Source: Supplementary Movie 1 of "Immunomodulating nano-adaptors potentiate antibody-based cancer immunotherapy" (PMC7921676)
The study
The authors attach two kinds of antibody, one against immune cells and one against tumour cells, to a single nanoparticle, and test how this affects immune attack on mouse tumour cells compared with the same antibodies given free or on separate particles.

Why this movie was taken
It is the control condition in a set of four co-culture movies that differ only in treatment. Mouse B16-F10 melanoma cells expressing mCherry (red) were plated at 5,000 per well; 50,000 stimulated mouse CD8+ T cells labelled with CellTrace Blue (blue) were added. This well received IgG control antibody (20 µg/mL), with no anti-PD1 or anti-PDL1. Annexin V-FITC (green) in the medium marks apoptotic cells. Single panel with the colours merged, from a high-content imaging system; one image every 45 min for 48 h (65 frames). No clock or scale bar is visible in the first and last frames.

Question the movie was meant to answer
Under control antibody, what happens over time to the tumour cells and T cells, and does the Annexin V signal on them change?

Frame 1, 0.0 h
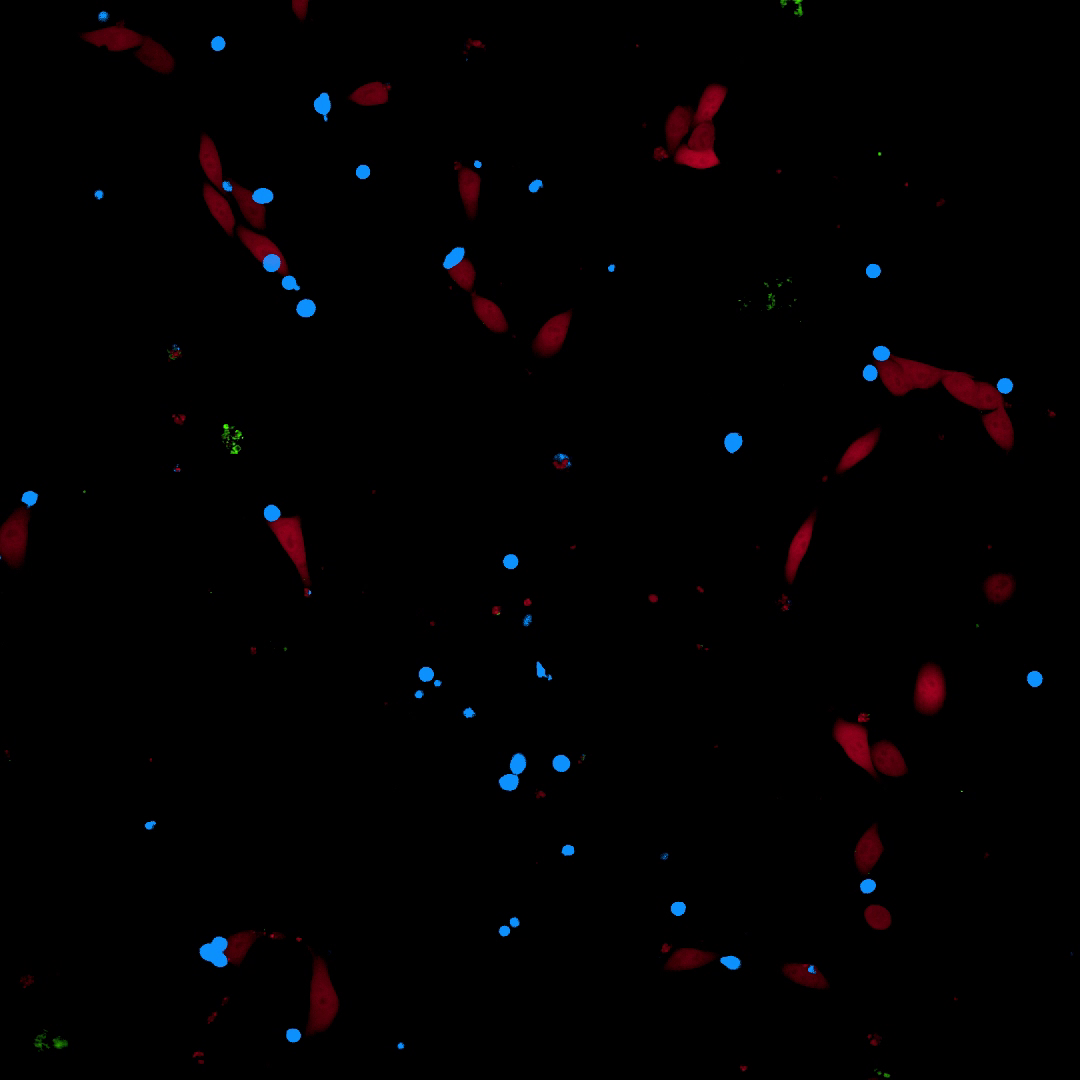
Melanoma cells and activated CD8+ T cells share this well. A CD8+ T cell normally crawls over its target, and if its receptor recognises peptide on MHC class I, it forms a synapse and delivers perforin and granzymes, which trigger apoptosis. Work elsewhere shows that T-cell interferon-γ raises both MHC-I and PD-L1 on B16 cells, and that PD-L1 engaging PD-1 dampens T-cell signalling. Control IgG leaves that brake intact, so the well tests how much killing, tumour growth and T-cell loss occur without blockade. Annexin V reports phosphatidylserine exposed on dying cells, or reached inside ruptured ones.

At the start the tumour cells look healthy: roughly thirty mCherry-filled cells are spread as spindles or polygons, singly or in small clusters, with much free substrate to grow into. CellTrace-labelled T cells are mostly compact and round; several touch tumour cells, though a still frame cannot separate synapses from chance contact. They do not outnumber the tumour cells tenfold as seeded, probably because many lie outside the focal plane or field. Annexin V marks only a few granular patches, apart from intact tumour cells, and these with the scattered mCherry and CellTrace fragments are probably remnants of cells that died before imaging.

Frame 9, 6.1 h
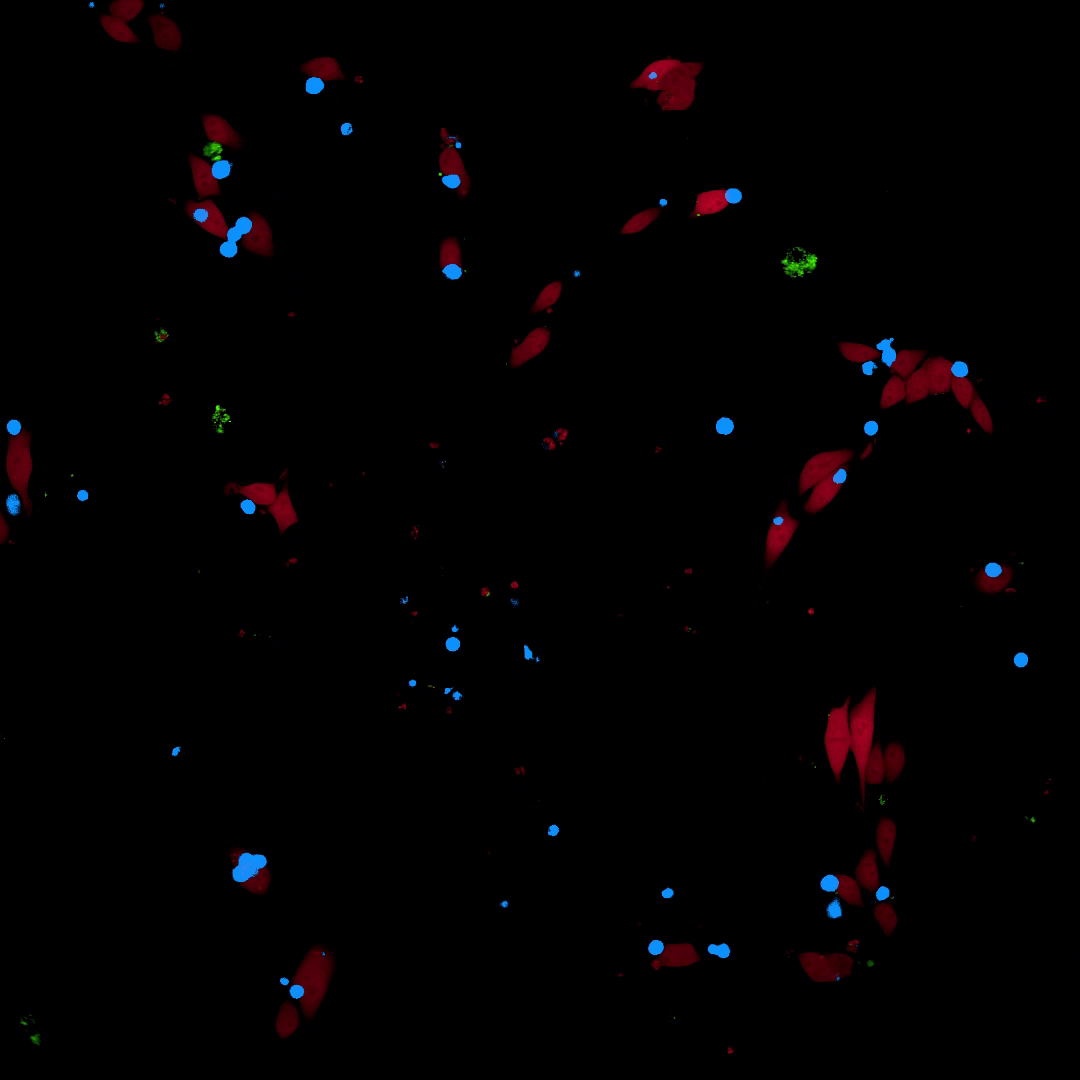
The melanoma cells are outgrowing any killing: they crawl, divide and keep their mCherry, rising from roughly thirty to about forty. In the left-centre of the field one spindle rounds and becomes two cells by 2.3 h. In the right-hand cluster a cell balls up near 3.8 h and two slender, probably daughter, cells lie there by about 4.6 h. Some of the gain may be migration into view.

More of the remaining CD8+ T cells now sit against tumour cells, several for hours, yet those partners stay intact. Contact is therefore not producing visible killing so far, through weak recognition, PD-1 restraint or both; this well alone cannot say which. A few T cells turn ragged or speckled, perhaps dying.

Annexin V brightens to a peak near 2.3 h on one mCherry-negative body, which then contracts into a hollow shell, so my "died before imaging" needs amending: its membrane was still being exposed or labelled. It is nearly twice as wide as a T cell, so it may be a melanoma cell that had already lost its mCherry; in a treated well of the same study, dying melanoma cells end as mCherry-free Annexin V shells. Another patch appears by 4.6–5.3 h in the upper-left cluster, whose four tumour cells all persist, so it is probably on another cell or debris.

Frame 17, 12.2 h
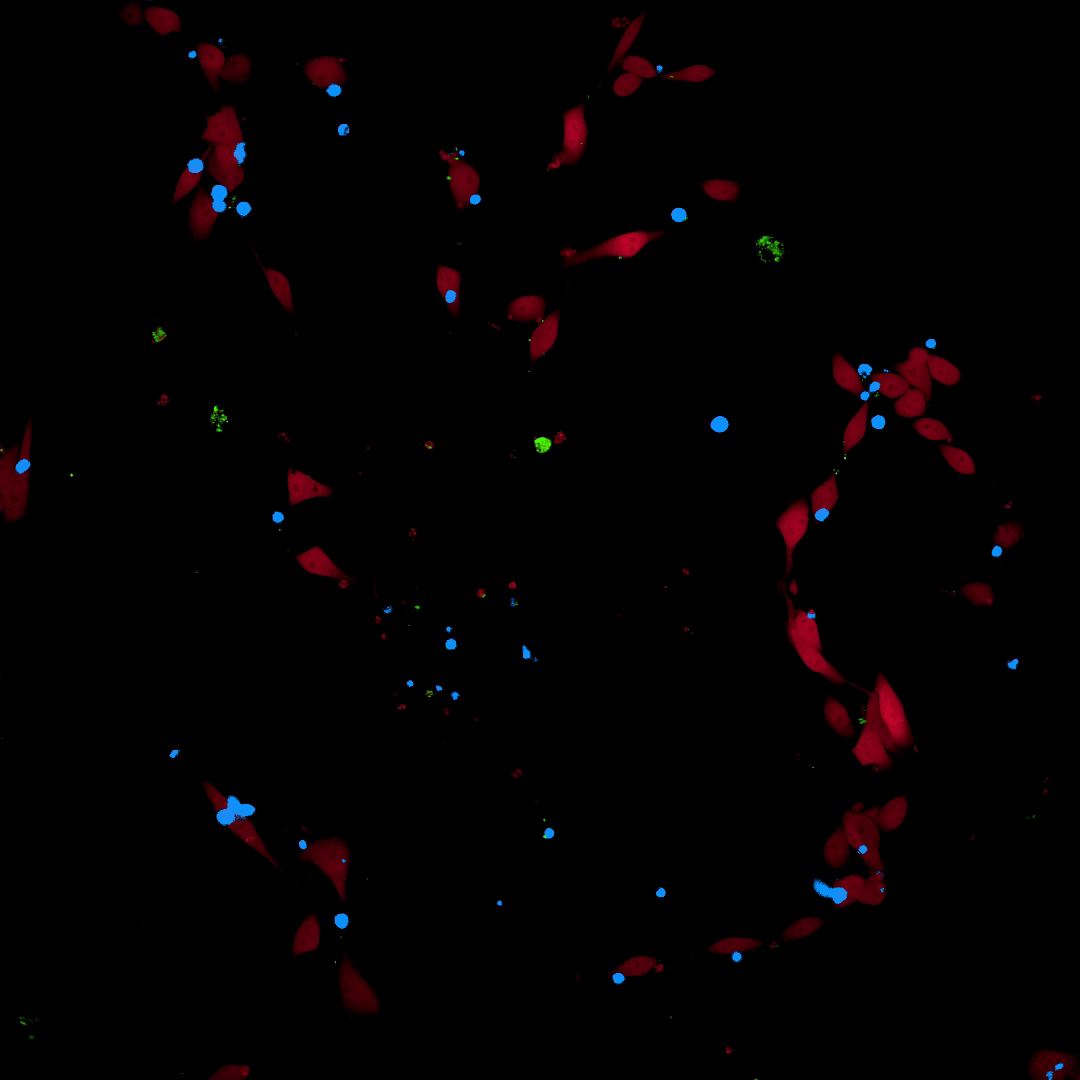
The melanoma is still gaining ground: about forty tumour cells have become roughly fifty-five through division and probably some immigration, while intact cells keep their mCherry and do not turn Annexin V-positive. Clusters loosen as cells crawl apart, and on the right two groups extend toward each other and join in a chain by 11.4 h.

Prolonged CD8+ contact still causes no visible killing. At lower left, a tumour cell carrying several T cells stays alive and stretches into a spindle. At the right edge, a cell bearing a T cell through 9.9 h is replaced by two by 11.4 h, so it probably divided. Weak recognition and PD-1 restraint remain equally possible.

T cells are not expanding here: CellTrace-labelled bodies stay near forty-five, but their typical labelled area roughly halves between 6 and 12 h. Loss of activation size, division, fragmentation or simple fading of the dye could each do that. One isolated cell on the right shrinks and turns ragged at 9.9 h, probably dying. A compact, T-cell-sized Annexin V-positive body appears centrally between 8.4 and 9.1 h, without mCherry or evident CellTrace; it may have settled there already dying. The upper-left Annexin V patch largely disperses while its neighbours survive, supporting debris.

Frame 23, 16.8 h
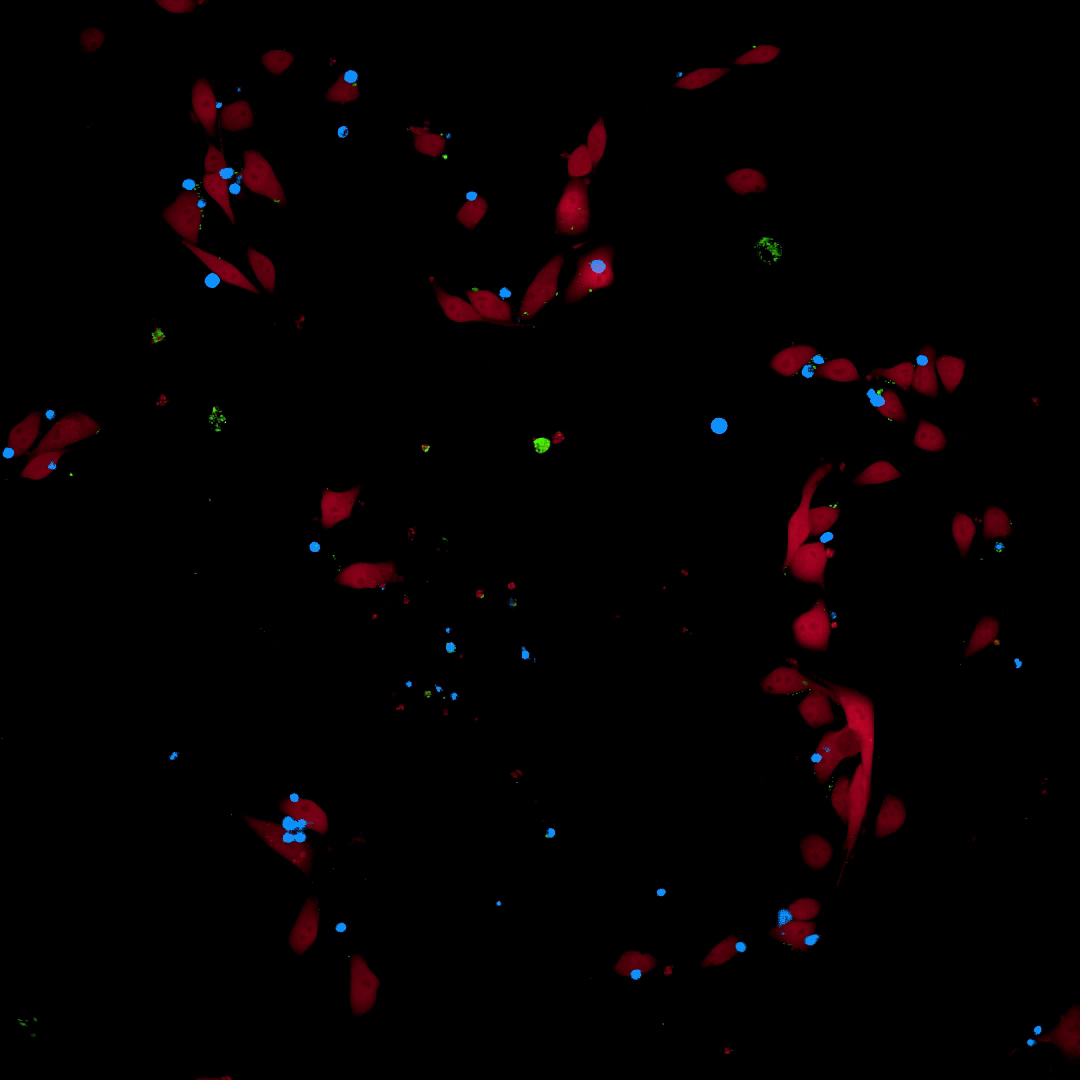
The melanoma still survives contact with CD8+ T cells, but its net gain has slowed: about fifty-five tumour cells become roughly sixty, and some enter from the left edge. Crawling now reshapes the population more than division. On the right, neighbours pull apart and regroup, while one bright cell stretches into a long spindle.

At the right edge the tumour cell touching a T cell gains a neighbour by about 14.5 h, because another cell leaves the right-hand cluster and crawls down beside it. The T cell there shrinks to less than half its earlier labelled area, and from 15.2 h it is ringed by Annexin V specks. It remains one body beside its intact partner, so this is suggestive of T-cell stress or death rather than proof.

In the upper centre, a spindle meets a T cell by 13 h and contracts; from 14.5 h the two overlap, yet the tumour cell keeps its mCherry. The T cell could lie above, below or inside it.

Several isolated T cells barely move, whereas the lower-left group shifts with its tumour partner. Many are therefore probably passengers or inactive rather than actively searching. Fine Annexin V specks beside tumour cells may be T-cell debris.

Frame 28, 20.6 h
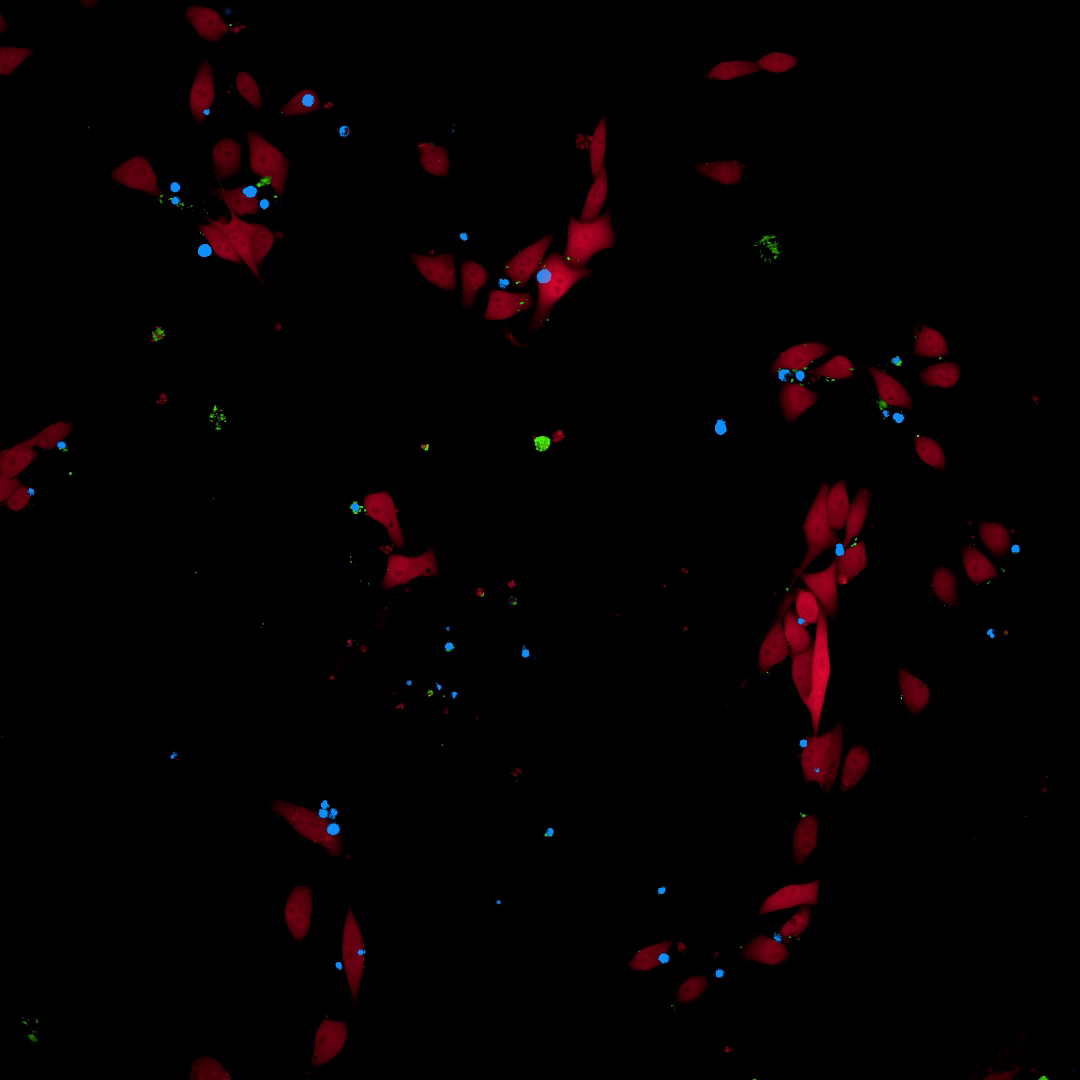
The melanoma continues to outlast the T cells, but it now gains slowly, from about sixty to about sixty-five tumour cells by my rough count. Rearrangement dominates: in the right-hand column the long, bright spindle retracts by 19.8 h and is elongated again at 20.6 h, while a neighbour crawls out to join the group near the right edge.

Contacts end without visible tumour death. In the upper centre, a tumour cell joins the cluster below and leaves its T cell behind; nearby, the overlapping pair stays together and the tumour cell keeps its mCherry. At lower left, two tumour cells separate, both still carrying T cells. At the lower-right edge, a T-cell-bearing tumour cell leaves view, so its fate is unknown.

T cells show the clearest decline. The large isolated one loses more than a quarter of its labelled area between 17.5 and 19.0 h and becomes irregular. One touching an intact left-centre tumour cell gains Annexin V by 19.8–20.6 h, as does one in the right-hand cluster. T-cell apoptosis, from activation-induced death or waning cytokine support, is one reading; adhering debris or reversible phosphatidylserine exposure would look the same over so few frames.

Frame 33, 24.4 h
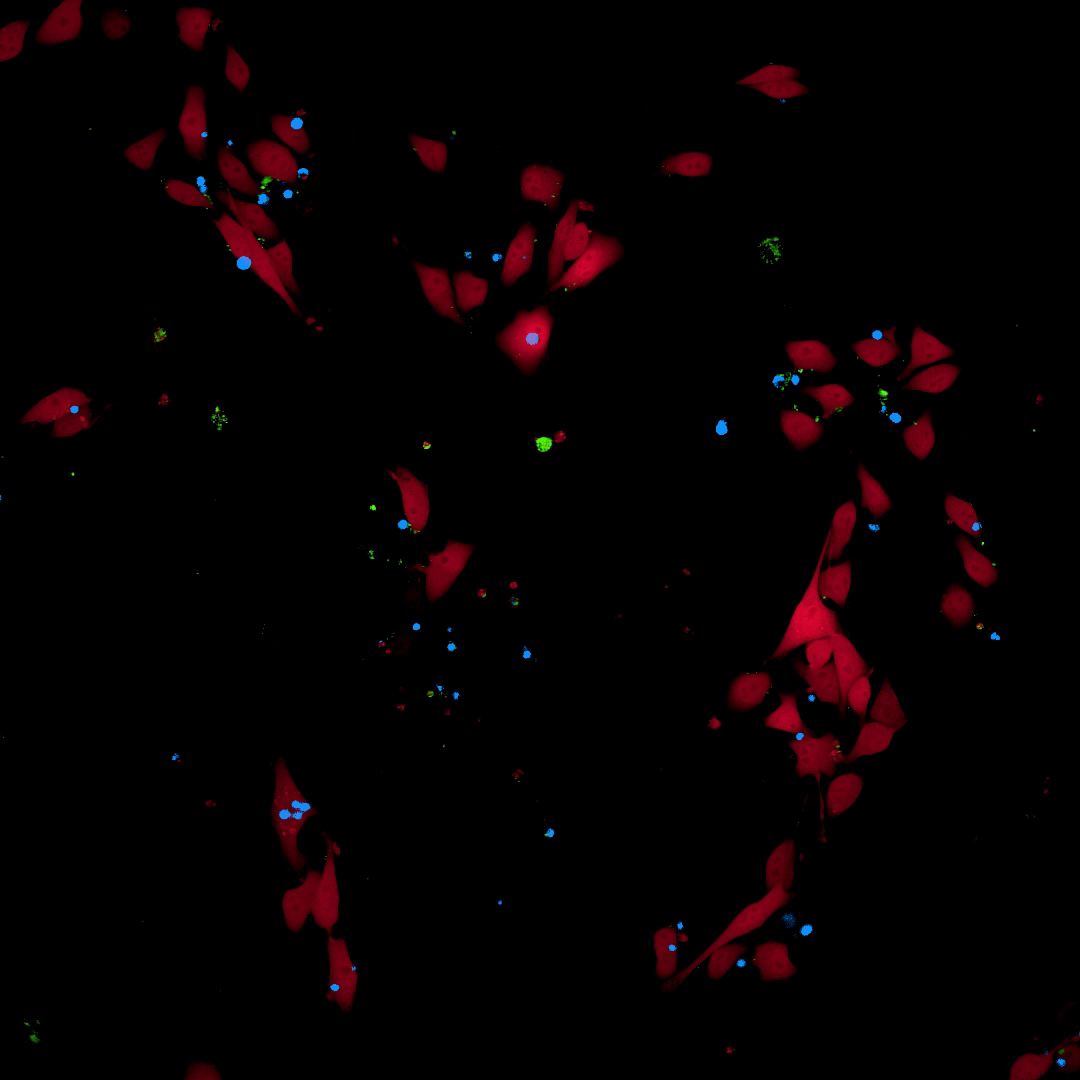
The melanoma holds its ground mainly by rearranging: I still count about sixty-five tumour cells, with no clear mitosis, and losses at the left edge look like cells crawling out of view. In the right-hand column the bright spindle seems to slide up along its neighbours by 22 h, then turns back and spreads, still trailing a long process; a lone cell nearby joins the group.

CD8+ T cells remain attached without visible killing. In the upper centre, the overlapping T cell moves away from the cluster with its tumour cell, making chance overlap less likely; it is probably attached or engulfed. The lower-left tumour cell reshapes and elongates under its T cells.

Annexin V on single T cells is unstable: the left-centre one is compact and largely clear of it by 24.4 h, with specks lying beside it, and one in the right-hand cluster clears too. That favours adhering debris or reversible phosphatidylserine exposure for those two. Between other CellTrace bodies of the right-hand cluster, however, Annexin V persists and roughly doubles after 20.6 h, so dying T cells or their fragments are probably collecting there, against tumour cells that stay intact.

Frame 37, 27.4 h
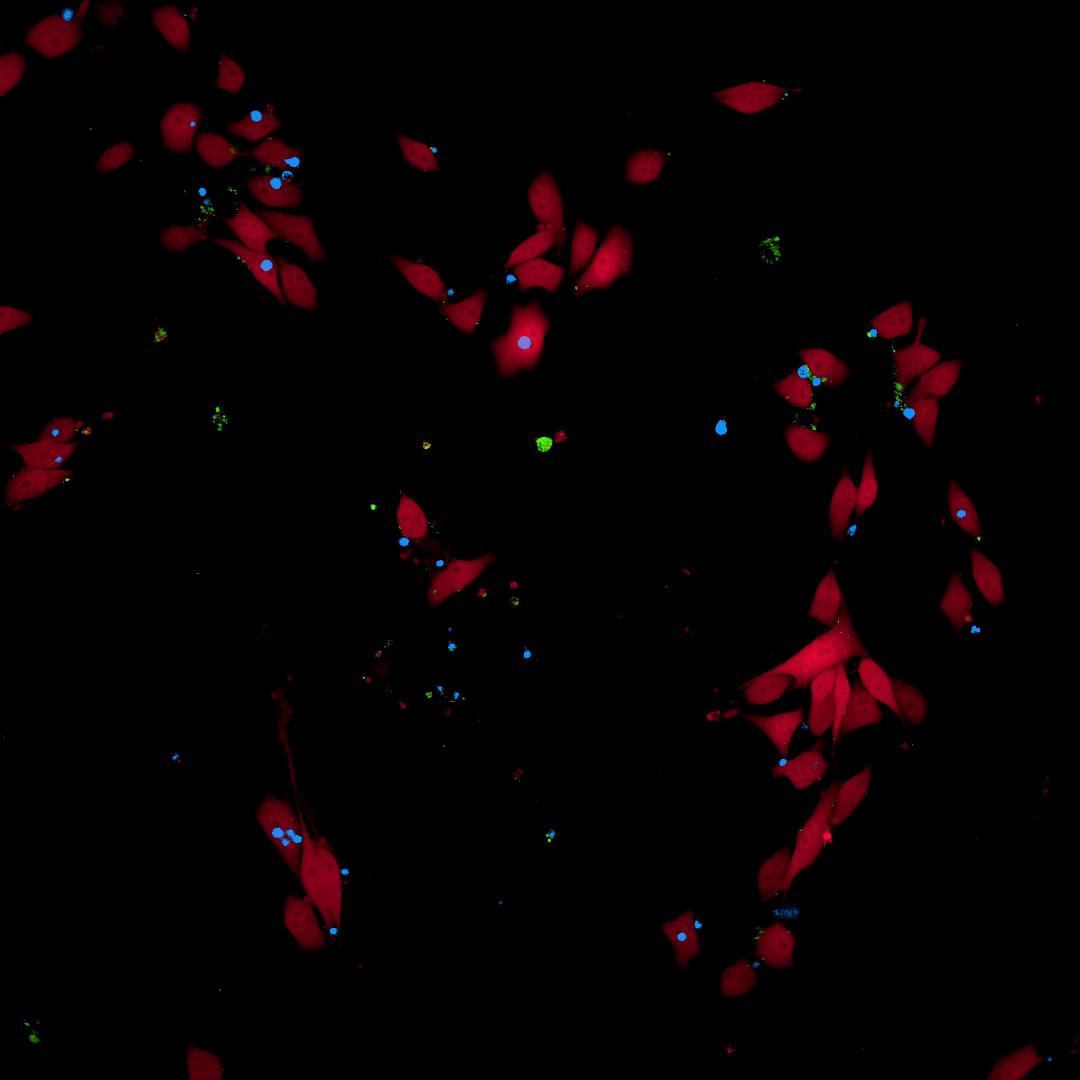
The melanoma remains at about sixty-five tumour cells by my rough count, with crawling and arrivals at the left edge but no clear mitosis. In the right-hand column, the bright spindle withdraws its upward process and spreads across its neighbours, while a thin, beaded mCherry strand breaks up behind it, probably a retraction fibre. So living cells shed mCherry fragments too: I should not read all of them as remnants of dead cells. Lower down, another spindle retracts its tail and crawls up to bridge two groups.

CD8+ T cells still cause no visible killing. The overlapping one shifts to its tumour cell's margin and back, and the lower-left group stays aboard an intact cell.

At lower right, a dim, granular CellTrace body that had lain beside a compact T cell for hours is the only one of the two clearly seen by 27.4 h, drawn out into a streak. The granular one is probably a dying or out-of-plane T cell; the compact one may have moved under a tumour cell, left focus or broken up. A little Annexin V appears on the tumour cell next to them. In the right-hand cluster, another T cell gains adjacent Annexin V only at 27.4 h, too recent to call apoptosis after the earlier reversal.

